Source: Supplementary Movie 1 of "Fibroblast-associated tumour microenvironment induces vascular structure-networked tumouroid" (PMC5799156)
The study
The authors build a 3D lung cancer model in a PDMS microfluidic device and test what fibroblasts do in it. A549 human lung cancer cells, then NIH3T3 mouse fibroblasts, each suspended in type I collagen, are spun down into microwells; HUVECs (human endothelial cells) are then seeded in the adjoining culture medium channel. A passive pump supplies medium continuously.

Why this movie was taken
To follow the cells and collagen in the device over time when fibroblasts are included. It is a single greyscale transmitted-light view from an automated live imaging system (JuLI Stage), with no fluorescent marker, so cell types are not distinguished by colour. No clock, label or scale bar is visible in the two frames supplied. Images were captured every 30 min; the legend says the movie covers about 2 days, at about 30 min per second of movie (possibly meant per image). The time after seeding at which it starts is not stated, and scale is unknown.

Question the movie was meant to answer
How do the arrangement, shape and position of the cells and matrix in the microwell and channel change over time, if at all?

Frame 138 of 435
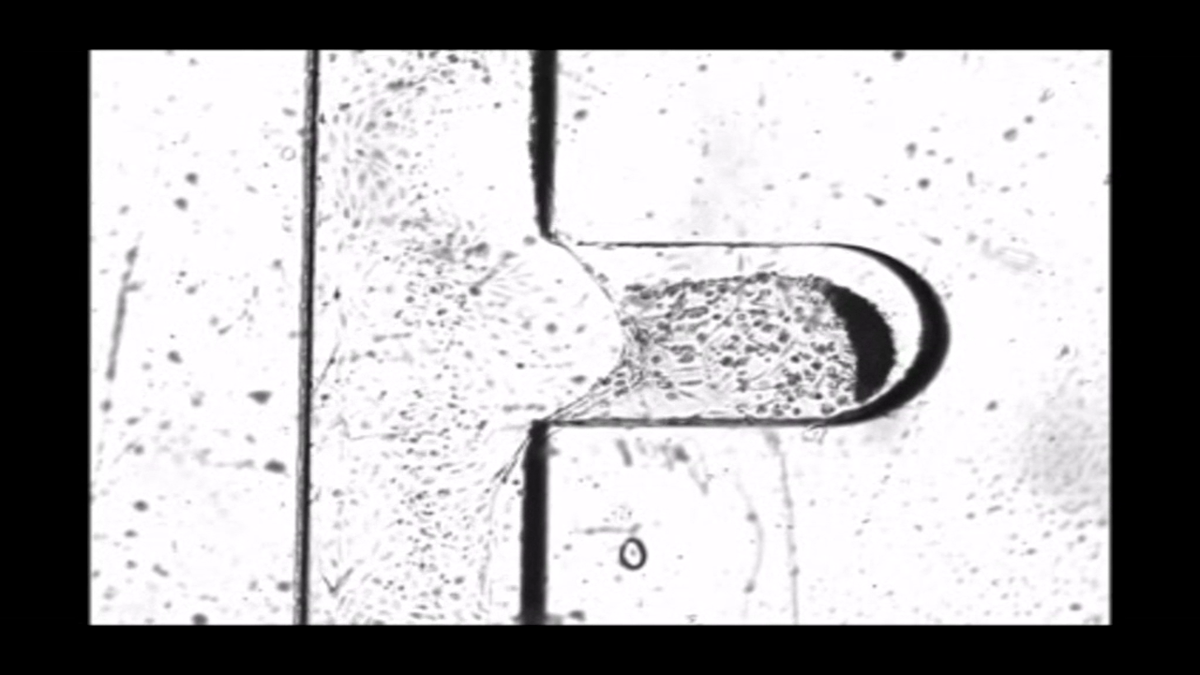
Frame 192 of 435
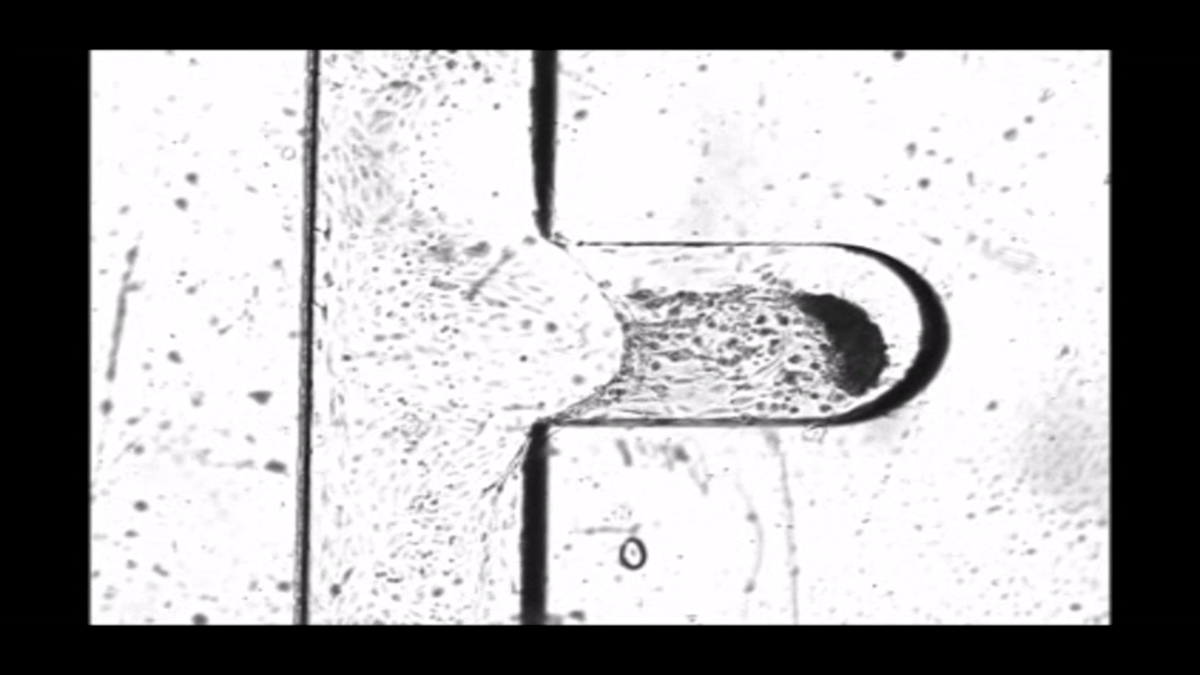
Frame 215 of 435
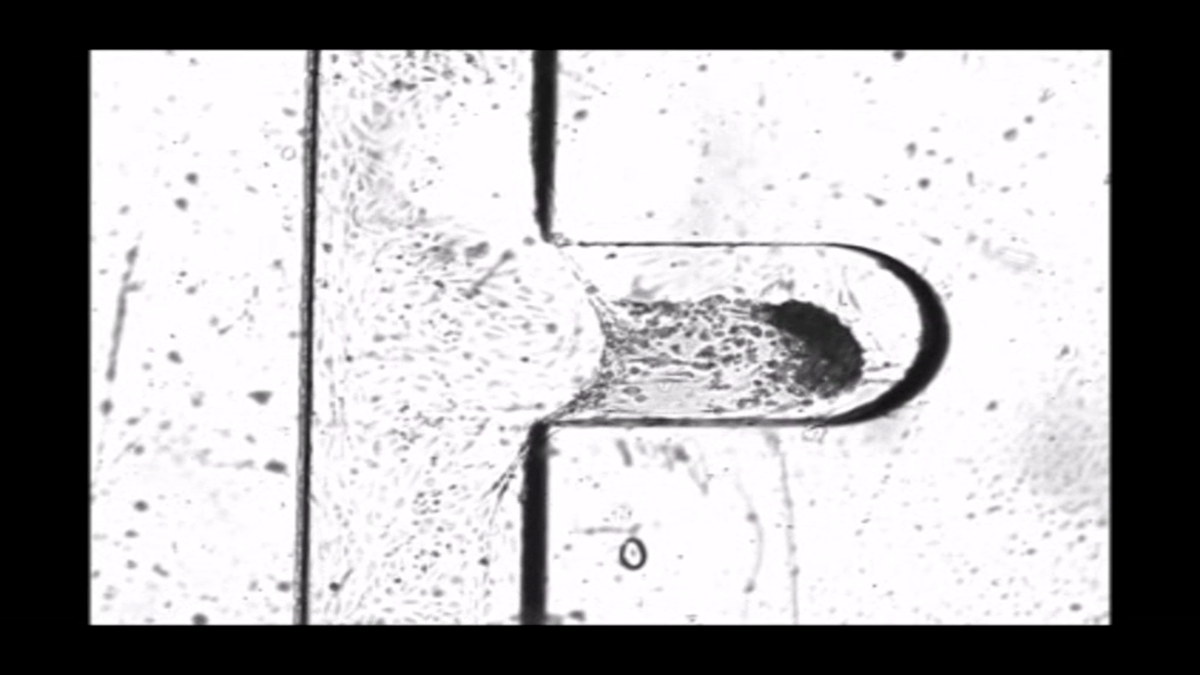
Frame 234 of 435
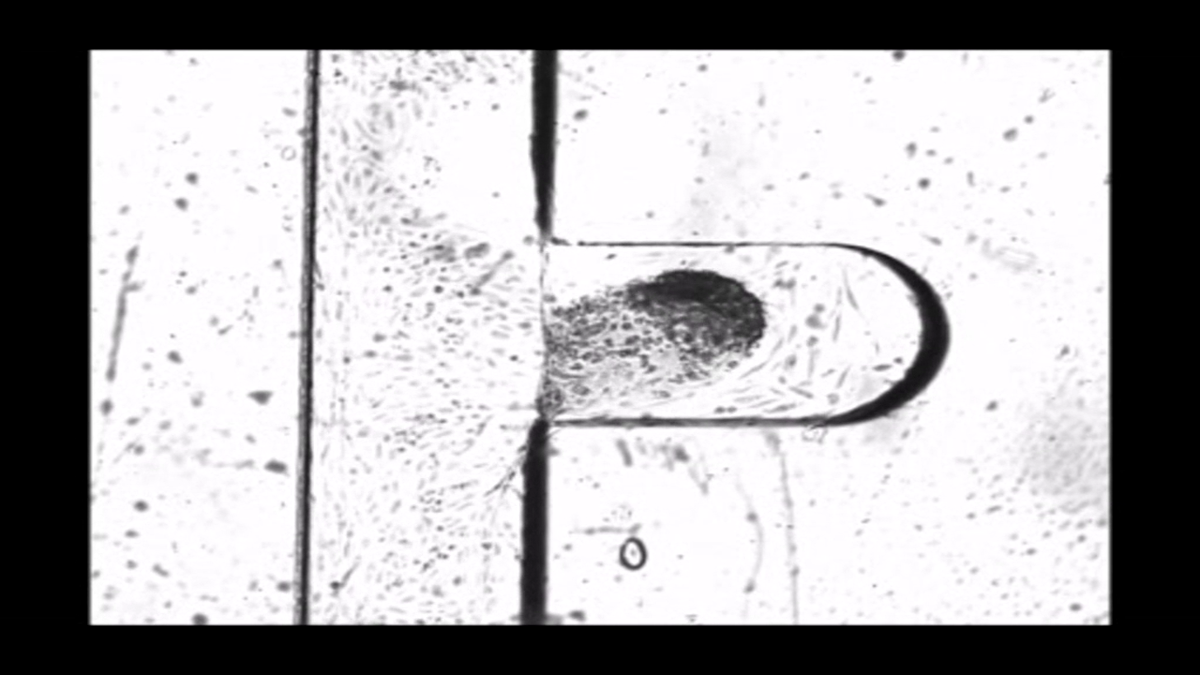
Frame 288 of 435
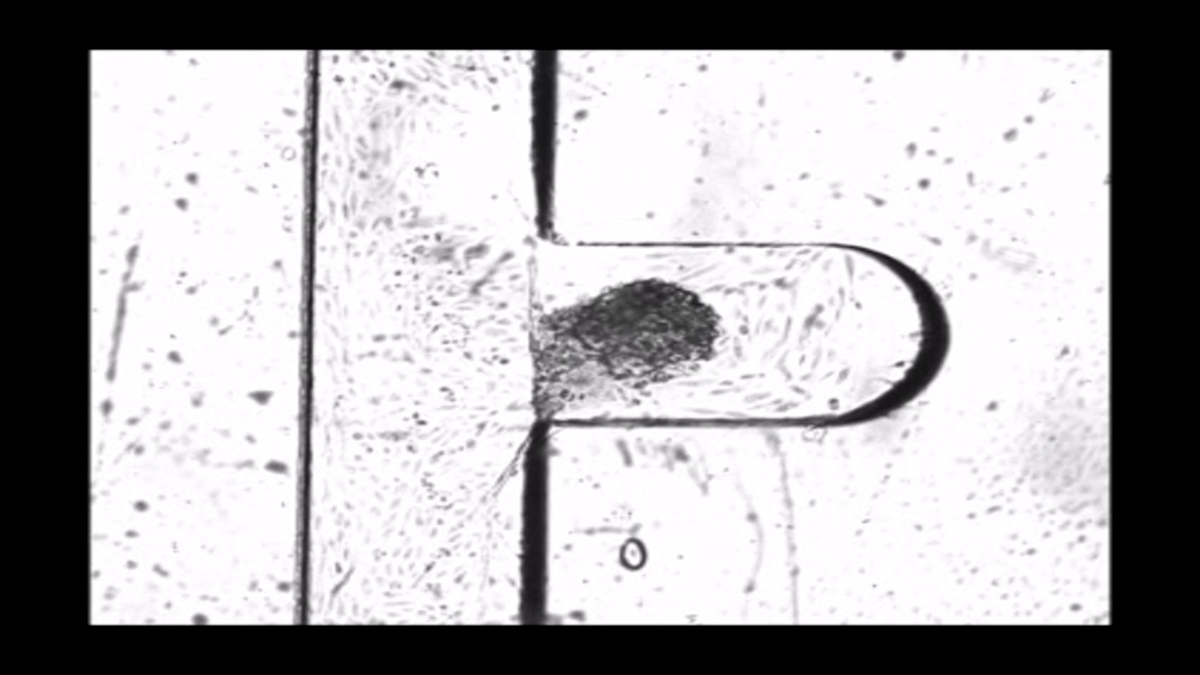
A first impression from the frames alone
The gel first travels as a unit while its pinned mouth boundary straightens, then shortens in place. Seen: the bowed boundary holds its apex for a long time. After the far end is free it flattens to a straight line between the two mouth corners while the far end moves the same way. Shortening dominates only once the line is nearly straight. Inference: tension stored in, or generated by, the cell-rich boundary tows the gel like a cable, and bulk traction takes over later. The motion spans several images, so it is slower than free elastic recoil of a soft gel would normally be. Active contraction, fluid drainage or gradual adhesion failure could set the rate. A pressure difference between well and channel could also move the boundary.

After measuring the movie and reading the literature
Released collagen gel slides first, then mostly shortens
In the one well filmed, once the far end of a cell-filled collagen plug let go, the plug slid towards the well mouth for about two and a half hours with only modest shortening while its bowed front edge pulled straight, and then shortened several times faster.

This is one event in one well. The experiments that would settle its cause (cutting the edge, blocking myosin, stopping flow) cannot be done on a movie, and the one mechanical test available went partly against towing by the edge.

What is seen is sound. About 70 distinct images make up the file, and the view is stable to under half a pixel during the event. From frame 198 to 228, five image steps or about two and a half hours at the stated interval, the far end of the gel moved 84 px and its front edge 65 px the same way, a shared fraction of 0.77. The front edge went from an arc 1.40 times its chord to nearly straight by hand tracing, and 1.43 to 1.05 by an automatic path. Shortening then rose: by edges, from 0.4-4% per image to 10, 6 and 5%; by texture, from 1-5% to 10, 9 and 5%. Cells on the floor stayed still, so the gel slid over them.

The phases are not clean. Texture inside the gel shortened about 12% during the slide, more than the 7% between edges, and the rise began while the edge was still bowed. The gel had also been narrowing sideways for many images beforehand, with little change lengthwise. Contraction does not start late.

My explanation, inferred, is a contracting gel held at both ends whose rear anchorage fails in steps. The lower-corner contact goes first, by eye at frames 168-198; the last trailing fibres disconnect by 228. Strain appears at the rear first, as that predicts. The edge behaves as taut: it shortens more than the gel and does not buckle. But if it were towing against rear drag, the front of the gel should be the most stretched; instead the front half shortened most just before the edge became straight. The slide also ends within one image of both edge straightening and fibre loss. I give edge towing 0.25. Pressure is unlikely but was not recorded. Immediate elastic recoil is too fast: published matrices recoil mainly within ten minutes of release.

The paper reports detachment, contraction and migration, not this order, and its drawing shows the interface dipping over time, the reverse of the movie. Its stills argue against generality: 3 of 4 fibroblast series show a rounded mass on a stalk still inside the well, and compacted masses also occur without fibroblasts. The second movie starts too late.

Left as new is an unreported order of events in one well, built from known ingredients.

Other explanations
1. Bulk contraction with corners as the only anchors and a passive edge (0.45, overlaps with the best explanation). For: contraction precedes the slide, and the front half shortens strongly at 222-228. Against: for 204-215 strain is only 0.4-1% per image while the gel moves 7-9 px, so something else, such as rear drag or edge geometry, must shape the motion.
2. Peeling of rear and floor adhesions sets the rate (compatible with the best explanation). For: about 2 h of acceleration, trailing fibres, left-behind floor cells. Against: nothing decisive; forces on fibres unknown.
3. Pressure or flow moving the boundary (0.05). For: perfused device, pressure not recorded. Against: gaps around the gel should vent pressure; slow 2-5 ml/day supply. Zero motion of attached cells is weak evidence, because attached cells would not show flow.
4. Immediate elastic recoil alone (<0.05). Matrices released at once recoil mainly within 10 min (PMC6650198); here about 2.5-3 h with acceleration.
5. Drift, focus or repeated-frame artefact: excluded.

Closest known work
Nearest: PMC6650198 (opened). Anchored fibroblast collagen matrices build tension and contract on release, fast within 10 min and then slowly. Same: tension stored under anchorage and revealed by release. Differs: sudden complete release by pipette, area only, no pinned free edge, no sliding phase. Left as new: the order slide-with-straightening-edge then faster shortening, in one self-detaching gel.
PMC5799156 (opened, source): detachment, contraction and migration of the same gel; not the order.
PMC9832972 (opened): contractile surface filaments balance pressure and curvature in fibroblast microtissues; growth equilibrium, no release.
PMC9911700 (opened): optogenetic fibroblast-collagen tissues; local contraction stretches the passive part; stays anchored.
PMC5001707 (opened): fibroblasts accumulate at the surface of contracted collagen microtissues; no sliding in the passages read.
PMC6702460 (opened): microscale collagen gel contraction device; notes ill-defined gel-substrate friction.
PMC12385777 (not opened; abstract): gel densification and force transmission with microstring tethers.
Eight searches; none returned this sequence. That is a limited search.

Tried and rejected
Drift, focus and repeated frames. First far-end detector locked on the wall (constant 903); replaced. Strain fits after 228 in a check mixed in stationary floor cells; redone in a check, where rear-half fits after 234 are still unreliable (+0.020, +0.001). Automatic boundary: one failed scale at 204, invalid after 228. My earlier reading that the gel moved almost rigidly was softened: texture strain in the slide is about 12%, not 7%. My earlier 0.4 for edge towing was lowered to 0.25 because the front half shortened most at 222-228. 'Uniform shortening from the start' and 'bulk traction only later' both fail. A check failed (missing module).

